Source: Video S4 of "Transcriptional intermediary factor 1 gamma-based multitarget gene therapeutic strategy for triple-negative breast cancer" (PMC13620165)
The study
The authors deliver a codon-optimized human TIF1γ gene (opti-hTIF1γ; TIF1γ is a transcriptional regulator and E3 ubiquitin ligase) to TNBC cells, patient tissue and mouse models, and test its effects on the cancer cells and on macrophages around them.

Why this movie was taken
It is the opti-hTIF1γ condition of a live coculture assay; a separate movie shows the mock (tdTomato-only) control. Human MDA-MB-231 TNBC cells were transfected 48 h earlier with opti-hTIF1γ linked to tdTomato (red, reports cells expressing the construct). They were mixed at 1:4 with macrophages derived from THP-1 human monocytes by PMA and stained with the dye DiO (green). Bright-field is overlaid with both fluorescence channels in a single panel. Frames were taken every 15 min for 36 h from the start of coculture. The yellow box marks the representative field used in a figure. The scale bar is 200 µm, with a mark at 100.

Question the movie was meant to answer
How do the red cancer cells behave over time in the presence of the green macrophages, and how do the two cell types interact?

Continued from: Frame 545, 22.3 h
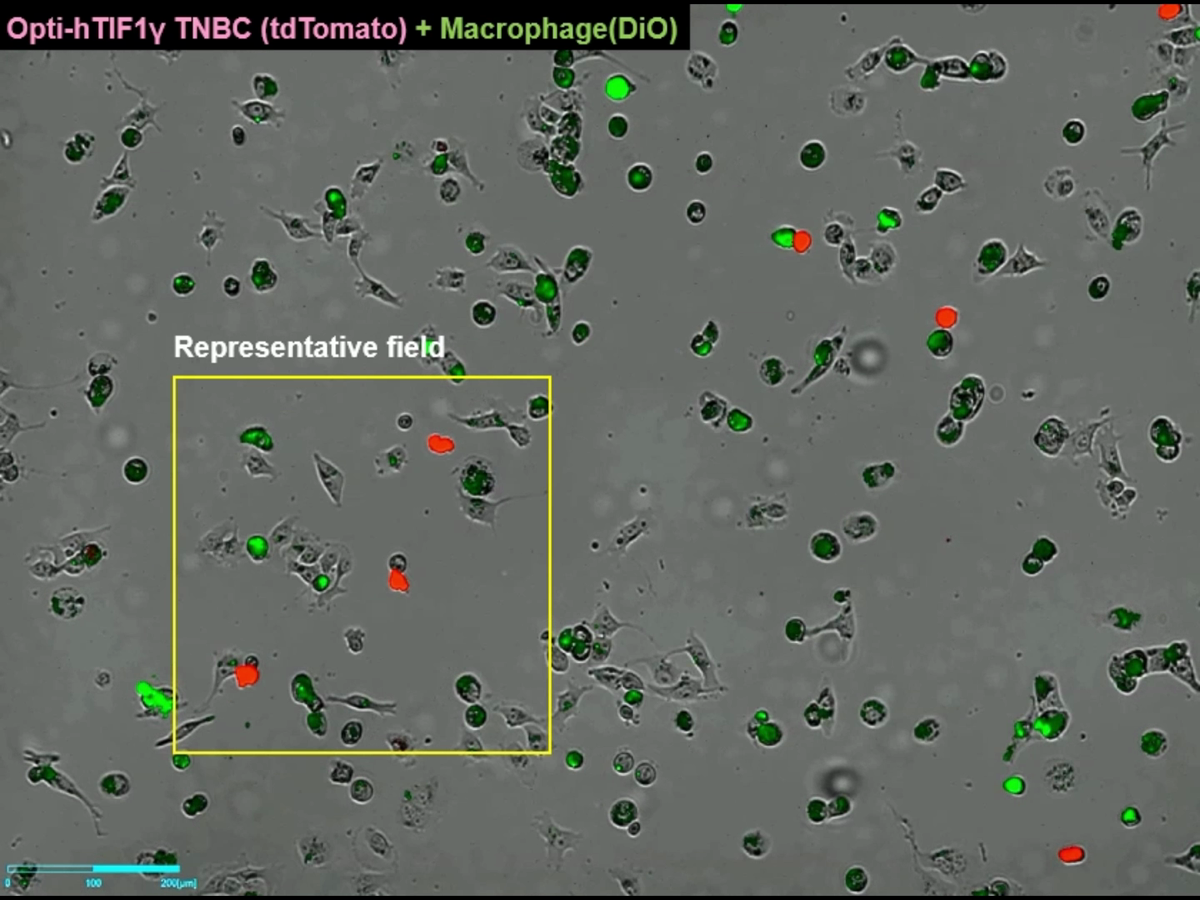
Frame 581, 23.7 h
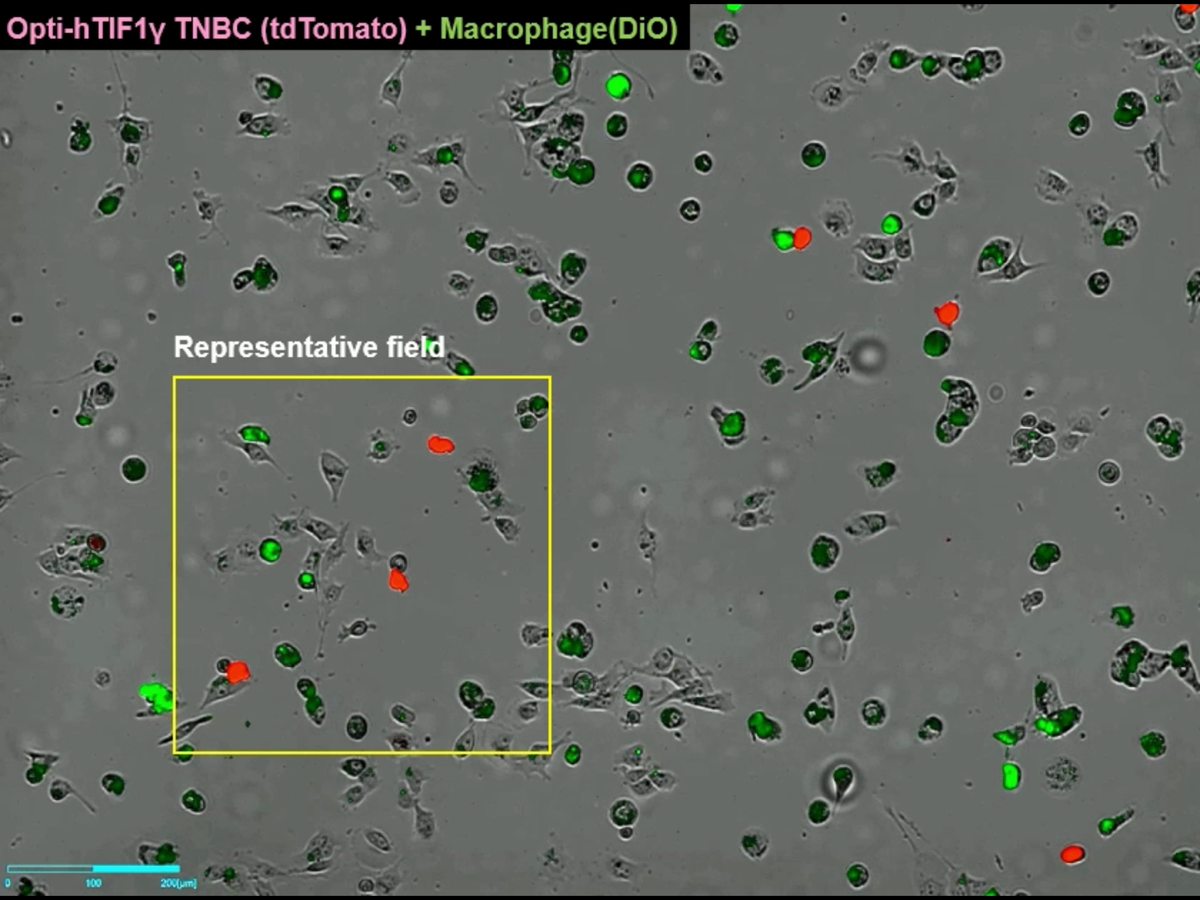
The seven bright tdTomato cancer cells still keep their signal without dividing, while the cells around them migrate and probe. The one that sits against a DiO-positive cell to the right of the field becomes spiky at 23.0–23.2 h, rounds at 23.5 h and is angular again by 23.7 h. Because these projections reverse and no pieces break off, active protrusion or blebbing is likelier than death or nibbling. At lower right, a round DiO-positive cell elongates beside another cancer cell by 23.7 h, consistent with probing, but shows no uptake.

Within the field, an unlabelled cell sends out a long process from 22.5 h and by 23.7 h its body has moved along it, as expected of front-led crawling, while its cluster loosens. One spread cell nears the central cancer cell's partner without visibly affecting the cancer cell.

The large DiO-positive cell stays granular, so a lasting change is likelier than a brief focus shift. Left of the field, a round cell still holds dim tdTomato, so clearance remains incomplete.

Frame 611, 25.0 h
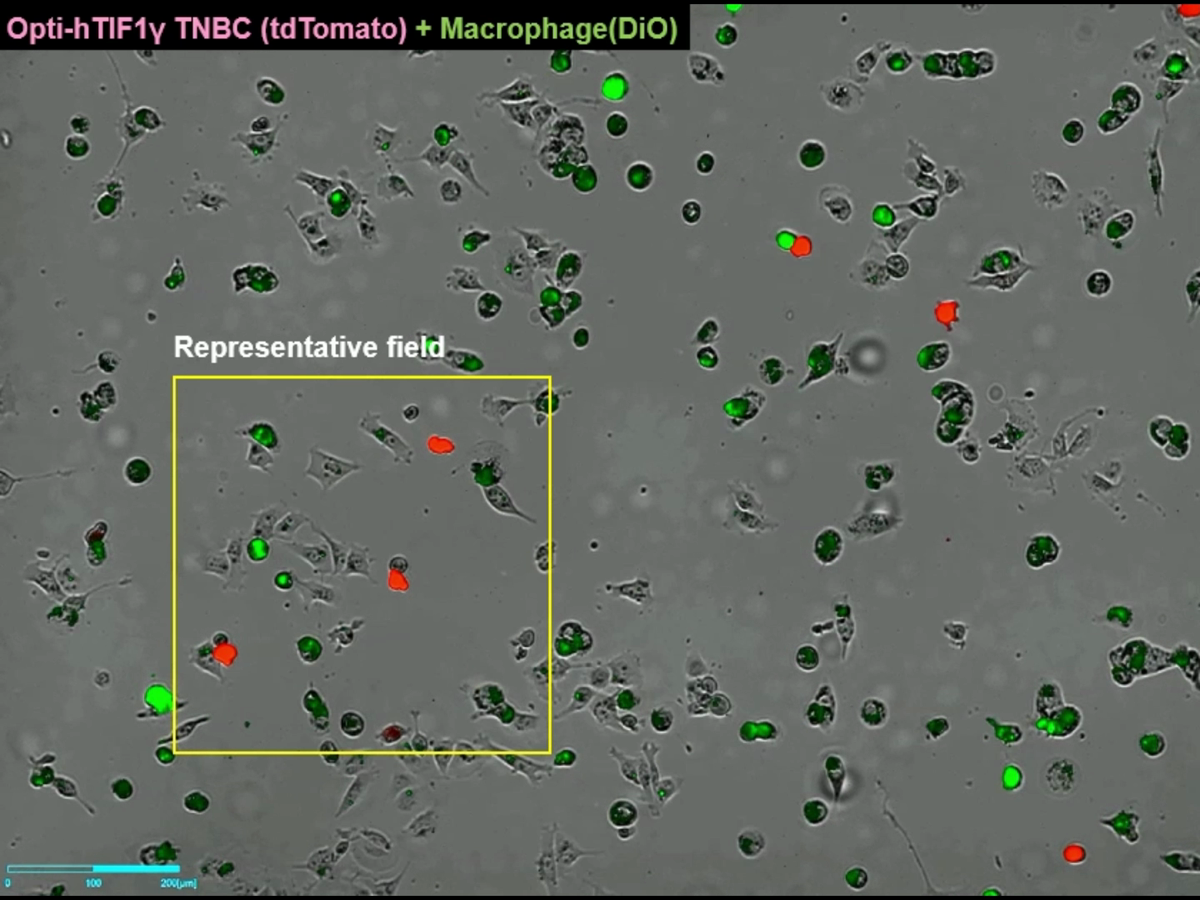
The seven bright tdTomato cells still survive without visible division, while nearby cells touch them and move on. In the representative field, the migrating spread cell reaches the central cancer cell's attached partner at 24.1–24.3 h, then draws back by 25.0 h, leaving the cancer cell's shape and signal essentially unchanged. At lower left, the cancer cell shifts inward as its spread partner shortens, again consistent with towing.

The dim tdTomato cell at the field's lower edge contracts from a spread shape by 24.1 h and stays compact. Its signal looks stronger, probably because the same protein is concentrated in a thicker cell; stress, early death or premitotic rounding are all possible, and no fragments or division are visible. Left of the field, the speckled tdTomato cell elongates against a DiO-positive cell as its unlabelled neighbours crawl away, but it remains distinguishable, so contact has not become clear uptake.

To the right, a rounded unlabelled cluster spreads into flat cells with long processes, showing that adhesion and motility remain active.

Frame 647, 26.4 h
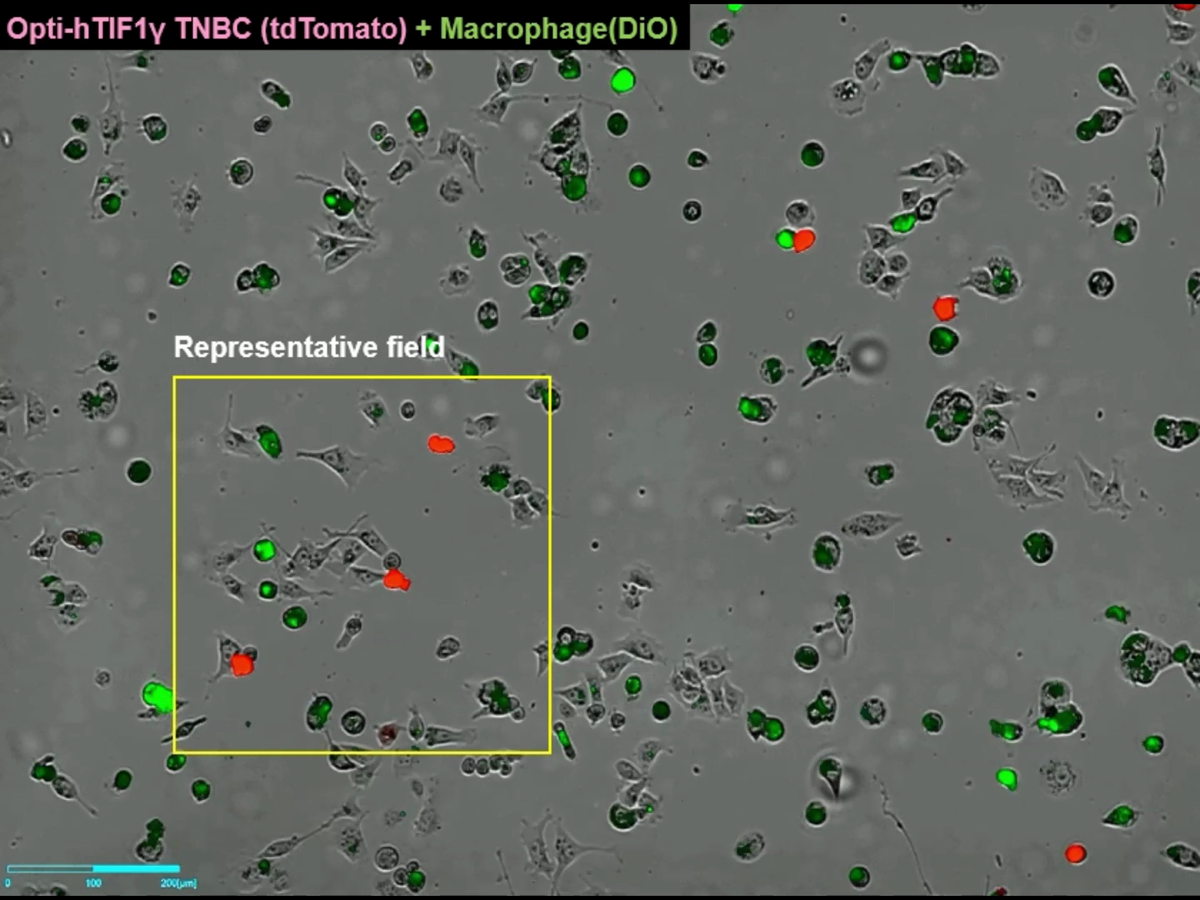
The bright tdTomato cancer cells still survive without dividing, while neighbours make new contacts with three of them. To the right of the representative field, the spiky cell pushes out rounded, tdTomato-filled knobs at 25.7 h and withdraws most by 26.4 h, which resembles pressure-driven blebbing. Because it keeps its signal and sheds no pieces, it is probably stressed or active rather than dying. A DiO-positive cell now lies against it, without visible uptake. Nearby, an unlabelled cell crawls about 40 µm and rounds beside the cancer–DiO pair. In the field, spread cells extend to the central cancer cell and its partner, and the lower-left cancer cell moves inward again with its partner.

The compact tdTomato cell at the field's lower edge becomes angular again by 26.4 h, and its signal dims and looks speckled. Its brightness also rose when it contracted, so thinning as it flattens may explain the change; deterioration or slow digestion remains possible, and no division supports the premitotic reading. Left of the field, faint tdTomato persists beside DiO.

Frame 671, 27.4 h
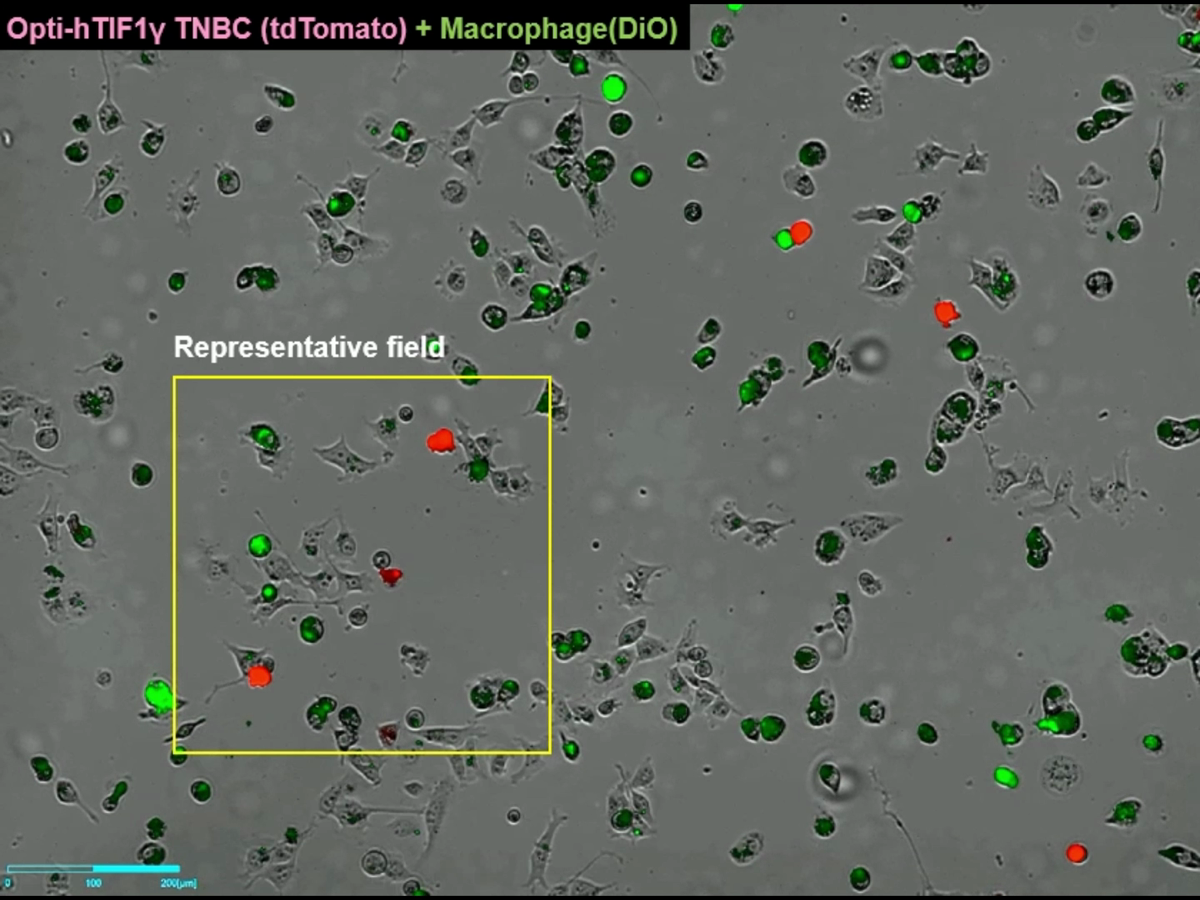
The long truce breaks for the central cancer cell in the representative field, which is now probably dying. It keeps full tdTomato signal at 26.6 h, then darkens progressively from about 26.8 h and by 27.4 h is a small, angular remnant. The other cancer cells in the field stay bright, so bleaching or a change in illumination is unlikely. Shrinkage with loss of a soluble protein fits a dying cell whose membrane has begun to leak. The spread cell touching it at 26.4 h has pulled away by 26.9 h and the small round partner gains no visible tdTomato, so neither engulfment nor nibbling is evident. Contact-triggered killing, construct toxicity and spontaneous death all remain possible.

A spread, partly DiO-positive cluster reaches the upper cancer cell by 27.2–27.4 h, and that cell enlarges slightly but stays bright. At lower left, the cancer cell remains bright and knobbly while its partner extends a long tail. The tdTomato cell at the field's lower edge stays dim and angular, so neither recovery nor breakup is evident there.

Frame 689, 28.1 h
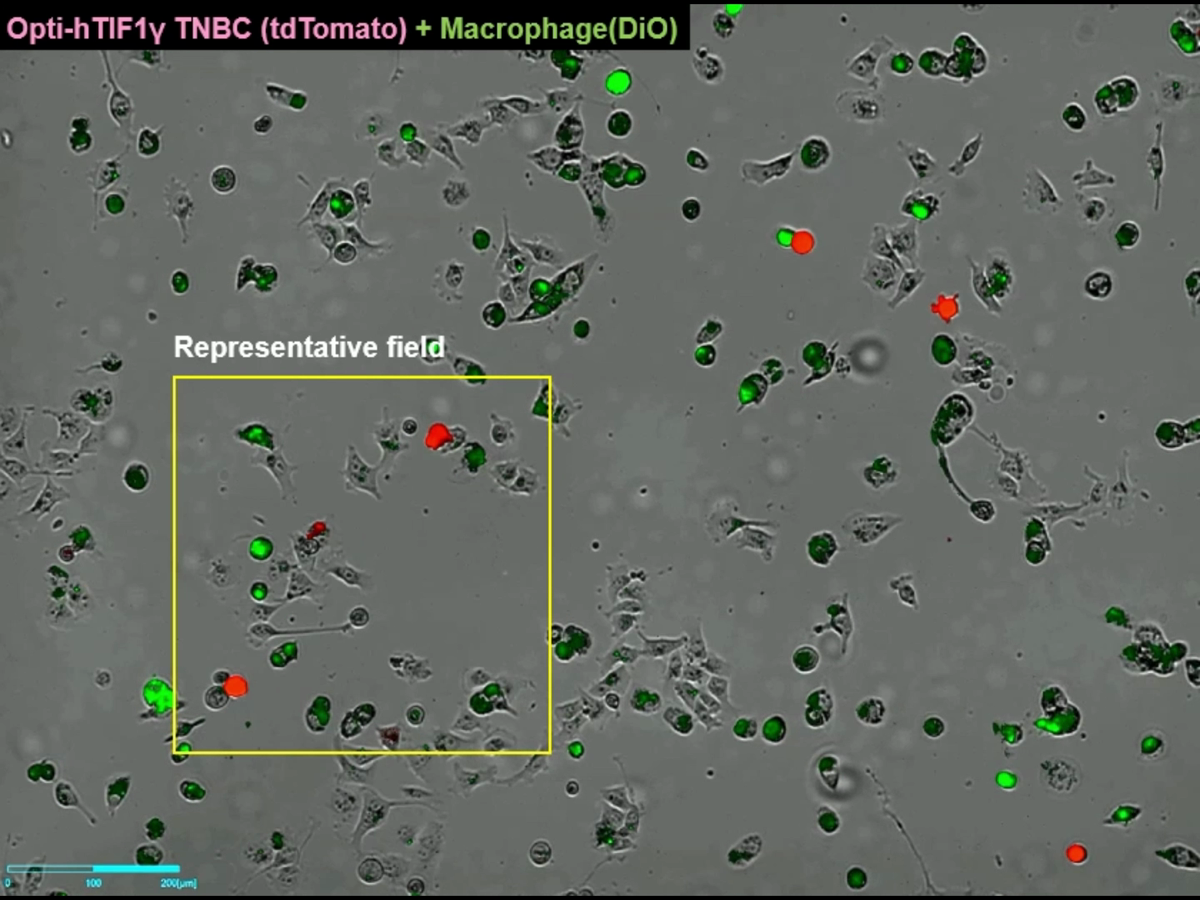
Neighbouring cells are now gathering in the dying central cancer cell, a step that could precede clearance but is not yet engulfment. By 27.7 h a spread, unlabelled cell has joined the round partner, and the pair and tdTomato remnant then shift together about 100 µm into the cluster by 28.1 h. Such a passive-looking body probably travels by adhesion and retraction of its neighbours. The remnant stays dim yet distinct, so uptake is unproven; the cell it has reached may be a macrophage or an untransfected cancer cell.

The upper cancer cell now begins to lose tdTomato: its displayed signal falls by about 15% between 27.4 and 28.1 h, soon after the spread, DiO-positive cluster reached it, while the cells to the right hold theirs. Early leakage is likely, with contact a possible cause. At the field's lower left, the partner withdraws its tail and rounds while the cancer cell rounds and moves about 30 µm, still bright. To the right, the blebbing cell again puts out tdTomato-filled knobs without visible shedding. Nearby, a large DiO-positive cell draws out a long process ending at a round body, which may be a tethered neighbour or its own swollen tip.

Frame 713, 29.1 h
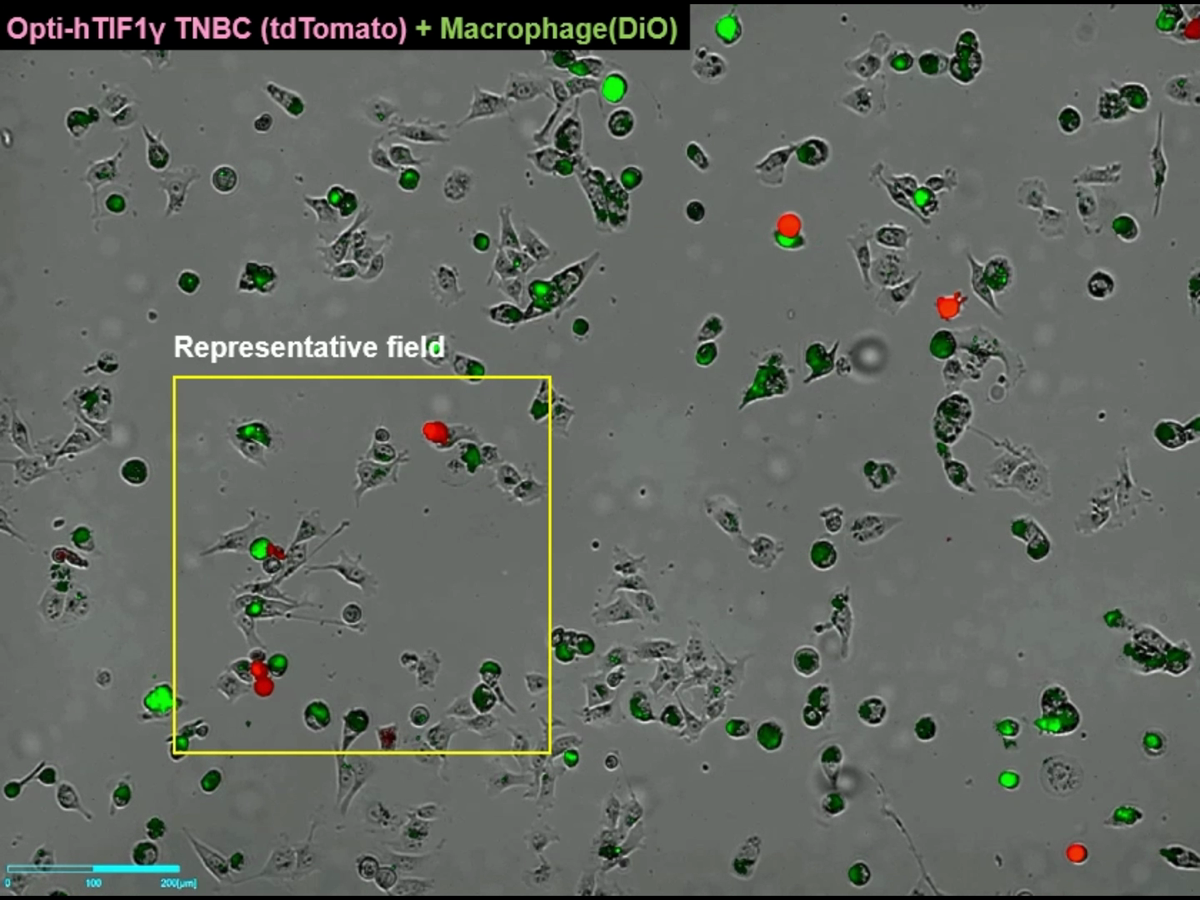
The lower-left cancer cell in the representative field is probably breaking up, although it mimics a division. Round at 28.1 h, it forms two connected lobes by 28.4 h and two compact, touching bodies by 29.1 h; but it darkens from 28.6 h and its displayed signal is about a third lower by 29.1 h, as expected of a leaking, fragmenting cell. A failed division remains possible. A DiO-positive cell touches one lobe without visible tdTomato uptake.

Other cells fail alongside it. The upper cancer cell keeps fading, about a fifth down since 27.4 h. At the upper-right corner, a much dimmer tdTomato cell now shows beside a DiO-positive cell, probably the bright one seen there until 27.2 h, though it was mostly out of view meanwhile. The central remnant shifts another 50 µm or so through the spread cluster until it meets a bright, round DiO-positive cell, irregular but distinct.

In the upper right, a DiO-positive cell spreads into a cap against its cancer-cell partner but does not advance around it; adhesion is likelier than a completed phagocytic cup. Nearby, the long tether shortens and brings its round body about 50 µm inward, showing contractile pulling. The spiky cell keeps blebbing.

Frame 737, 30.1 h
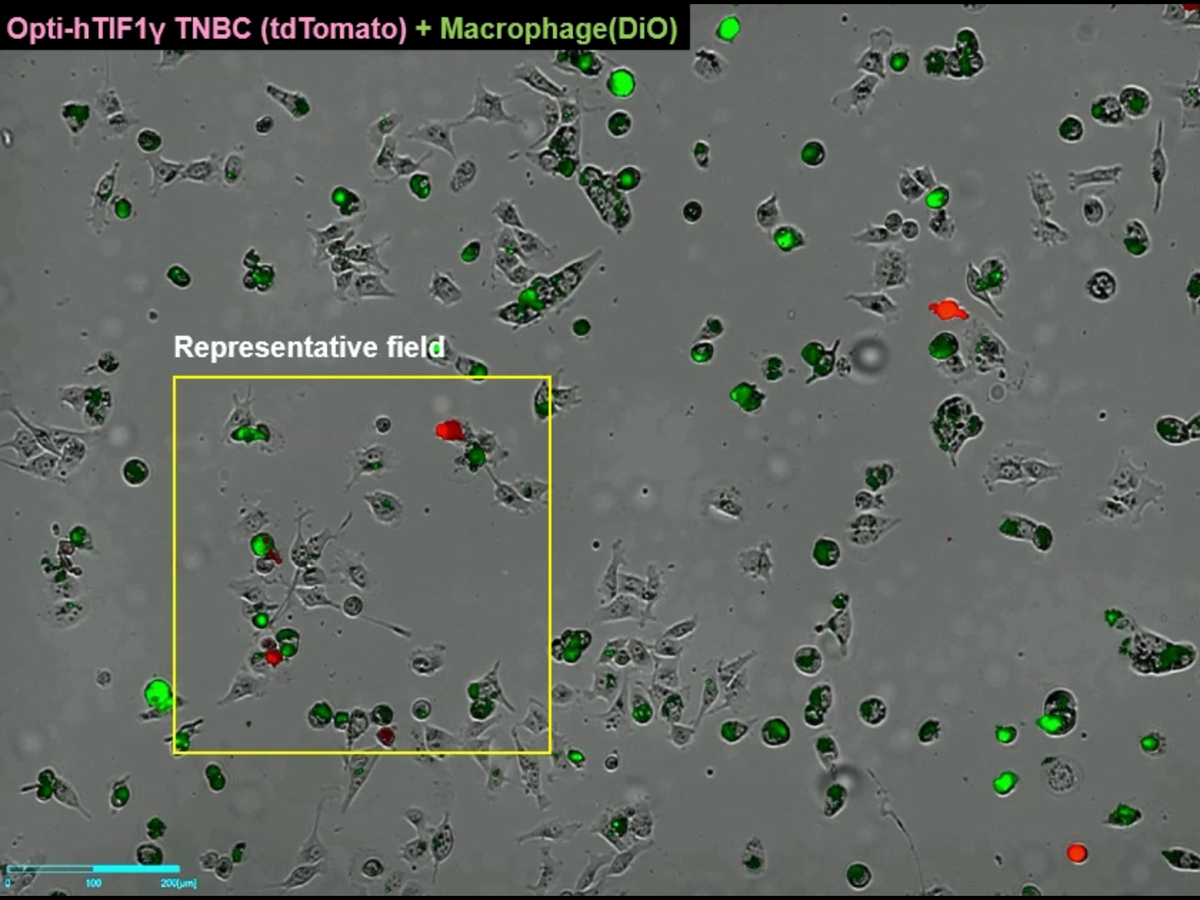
Another long-lived cancer cell is lost, and two more are failing. In the upper right, the tdTomato cell capped by a DiO-positive partner is full-sized at 29.5 h, smaller and darker at 29.6 h, and gone by 29.9 h. Digestion is unlikely to erase tdTomato that fast, so membrane rupture with leakage is likelier, perhaps followed by uptake of the collapsed body. The partner rounds but shows no tdTomato; contact killing and construct toxicity both remain possible.

At the field's lower left, the outer of the two bodies turns speckled and vanishes by 30.1 h, leaving one small angular piece. The small round partner attached to it, unlabelled by tdTomato before, now carries tdTomato speckles from about 29.6 h; it probably took up debris or leaked protein, though debris stuck to its surface would look similar. The upper-field cell keeps its size but its displayed signal is about 30% below that at 27.4 h, a slow leak or failing expression. The central remnant thins to a sliver beside its DiO-positive contact.

The spiky and lower-right cancer cells stay bright. In contrast, an unlabelled cell above the spiky one stays rounded from 29.5 h and becomes two smaller bodies by 30.1 h, probably an untransfected cancer cell dividing.

